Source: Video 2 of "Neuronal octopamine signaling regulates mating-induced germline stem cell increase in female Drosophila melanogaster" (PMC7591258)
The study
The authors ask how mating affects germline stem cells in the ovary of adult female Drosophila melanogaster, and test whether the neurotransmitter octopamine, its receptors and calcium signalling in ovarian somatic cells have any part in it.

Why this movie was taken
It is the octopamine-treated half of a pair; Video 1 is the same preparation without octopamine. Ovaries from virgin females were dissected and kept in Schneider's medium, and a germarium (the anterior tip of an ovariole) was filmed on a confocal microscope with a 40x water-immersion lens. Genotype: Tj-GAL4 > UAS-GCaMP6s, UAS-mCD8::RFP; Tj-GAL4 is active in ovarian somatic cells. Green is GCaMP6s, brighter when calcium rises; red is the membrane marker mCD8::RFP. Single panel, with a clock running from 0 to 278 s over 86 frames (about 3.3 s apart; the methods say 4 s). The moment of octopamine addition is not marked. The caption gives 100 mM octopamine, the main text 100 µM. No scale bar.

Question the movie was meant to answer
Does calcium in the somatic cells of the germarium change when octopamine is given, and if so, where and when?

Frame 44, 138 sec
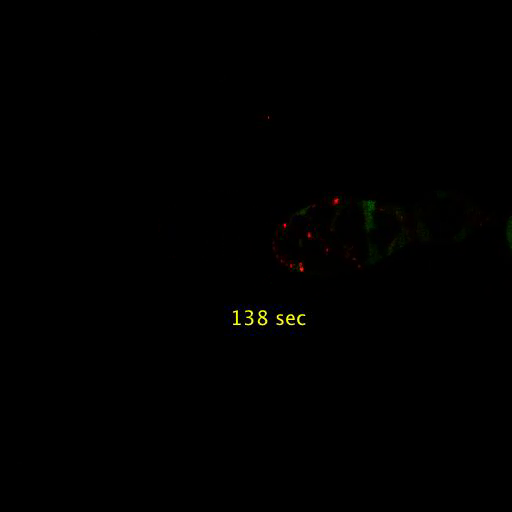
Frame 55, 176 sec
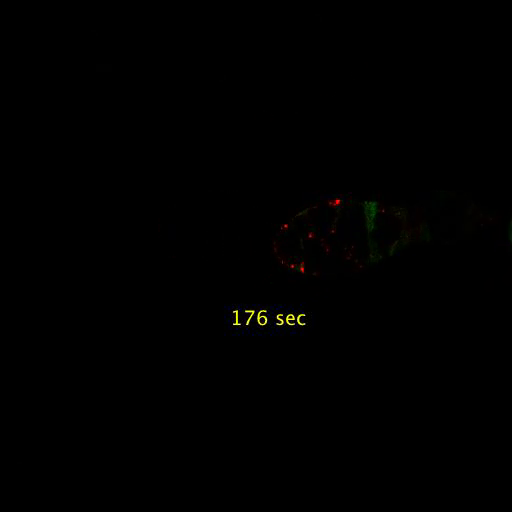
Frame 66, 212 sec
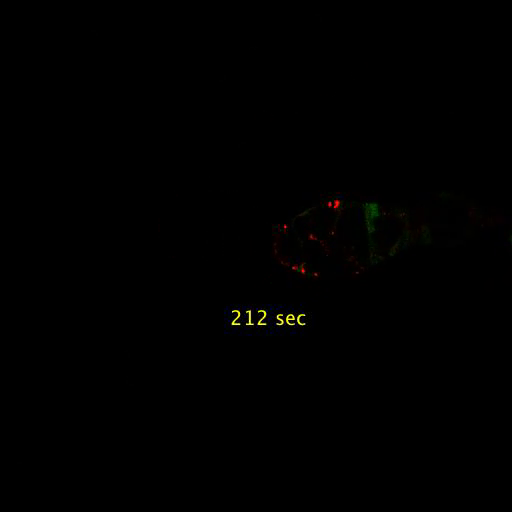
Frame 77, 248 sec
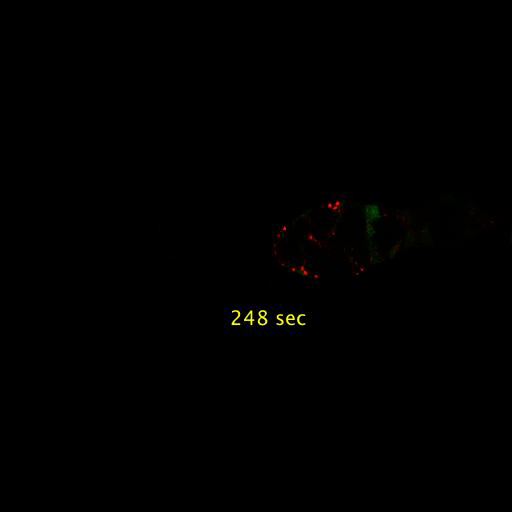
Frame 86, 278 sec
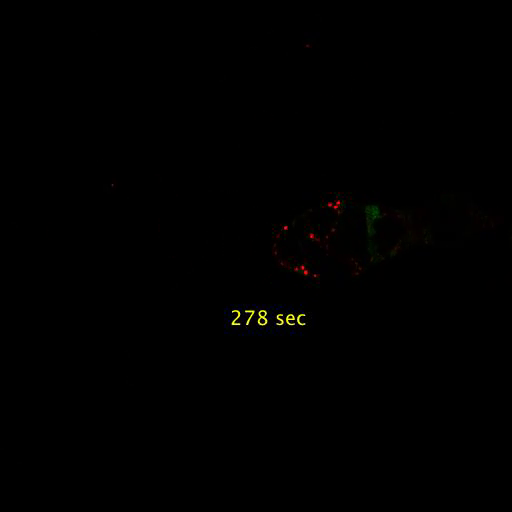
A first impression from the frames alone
Adjacent somatic cells hold octopamine-period calcium for very different lengths of time. Seen: the band's GCaMP6s stays above three quarters of its peak for about three minutes, while the cells immediately behind it fall to about 40% of theirs with steady mCD8::RFP. Known: stopping a calcium signal needs receptor desensitisation, store depletion or pumping, and a long plateau usually needs calcium entry. Inference: the band may contain follicle stem cells or their first daughters, and a switch from sustained to decaying calcium may mark an early step in follicle differentiation. A sustained signal confined to the escort/follicle border would give octopamine a spatially restricted output. Reporter saturation in the band could also hide a decline.

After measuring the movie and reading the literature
Octopamine calcium glow fades unevenly between neighbouring cells
In one fly germarium given octopamine, two of four parts of a band of follicle cells stayed bright for nearly three minutes while all four regions just behind it faded to about half, but whether calcium itself lasted longer in the band cannot be told from this one movie.

What would decide this is missing: there is one octopamine germarium, no z-stack and no way to measure saturation. The claim is confined to this germarium.

Somatic cells brighten at about 92-98 s. The brightest form a transverse band in front of the rounded region 3 cyst; follicle cells around that cyst and in the stalk follow. I registered the drifting tissue and measured four patches of band and four regions behind.

On average the first reader is right: the upper band rises from 1.9 to 26 and its averaged trace never drops below 0.755 of peak. Part by part, only 2 of 4 band patches hold three quarters throughout; the upper-left and middle end at 0.62. None of the 4 rear regions holds it; they end at 0.46-0.55. Dimness is not the reason, since lower band and lower rear start about equally bright and end at 0.85 and 0.46, or 0.91 and 0.66 with a hidden ten-level offset. The tissue shifts about 20 pixels as the rear starts to fade. Once it is quiet, all four rear regions still fall more (0.64-0.67) than all four band patches (0.73-1.01), but the gap is smaller.

GCaMP6s flattens near saturation, so one shared calcium decline could give unequal fading. That model fits 3 of 4 band patches, and green/red is higher and half-rise earlier in all four band patches than in all four rear regions. Against it, the upper-right patch is not fitted, and the brightest patch fades while the dim lower band holds. I give saturation with section shifts 40%, a real difference in calcium duration 30%, movement mainly 22%. Calcium entry, desensitisation and pumping are untested.

The stem-cell idea is weak: no marker is present, and the authors mark the band as follicle cells in what appears to be a still of this movie. They report that escort and follicle cells respond but plot escort cells only, with another driver. Their receptor reporters gave no reliable germarium signal. Elsewhere I found the octopamine response of mature follicle cells and spontaneous follicle-cell waves with non-participating polar cells, but not this comparison.

What is left is a modest, unreported difference in fading within one germarium, graded rather than a switch at one border. A lower-affinity sensor with z-stacks in several ovarioles would test it.

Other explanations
1. Genuine difference in calcium duration between some band cells and the cells behind: about 30%. For: brightness-matched lower band versus lower rear, 0.85 against 0.46, robust to offset; in the quiet period all 4 band parts decline less than all 4 rear regions. Against: 2 of 4 band parts fall to 0.62, so the difference does not follow the band; one germarium.
2. Focus or movement as main cause: about 22%. For: the tissue moves about 20 px between frames 37 and 43, as the rear begins to fall; the rear turns a few px relative to the band and the upper-right patch changes shape; much of the gap arises before the tissue settles; the anterior escort cell loses both green and red. Against: tracked rear still falls to 0.43-0.48 with red steady or rising; rear keeps falling (0.64-0.67) in the quiet period while red is 0.88-1.27.
3. Black-level clipping, haze or bleaching: about 5%. For: absolute losses are similar in upper band and rear; dim regions contain zero pixels. Against: offset test; bleaching should affect the band equally.
Remaining about 3%: other causes.
Separately, the follicle stem-cell reading is unlikely (about 10% that the band contains any): no marker is present, the band abuts the rounded region 3 cyst behind the usual 2a/2b stem-cell position (established knowledge), and the authors label it follicle cells.

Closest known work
Nearest: PMC7591258 (opened), the source: octopamine calcium response in germarium escort and follicle cells. Left as new: unequal decline between follicle-cell regions of one germarium.
PMC4608792 (opened, passages): octopamine calcium rise in mature stage-14 follicle cells, GCaMP5G, maximum near 6.5 min, Oamb-dependent follicle rupture; different stage, no neighbour comparison in the passages.
PMC5256874 (opened, passages): spontaneous waves starting in 1-2 follicle cells and spreading through Inx2 junctions; differing behaviour of follicle cells (polar cells never initiate or transmit) is known, but in later chambers without octopamine.
PMC8330916 (opened, passages): germline Zpg alters intensity and duration of follicle-cell flux; later stage, no octopamine.
PMC8689587 (opened, passages): the authors' review; no cell-by-cell duration.
PMC10283321, PMC8536258 (opened, passages): FSC and follicle-cell positions; no octopamine calcium found there.

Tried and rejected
Red-only phase correlation drifted before frame 40; replaced by rolling template matching. Frames before about 10 poorly registered and unused. Pixel saturation rejected. Black-level offset as sole cause rejected. Per-pixel ratio map dominated by movement, and its companion trace plot blank; only the printed numbers used. A single saturation model for every band part was tried and failed for 1 of 4. The next chamber's fall (142 to about 10) rejected because it leaves the frame. Second-chamber cells (0.50, 0.19) too dim and mobile.

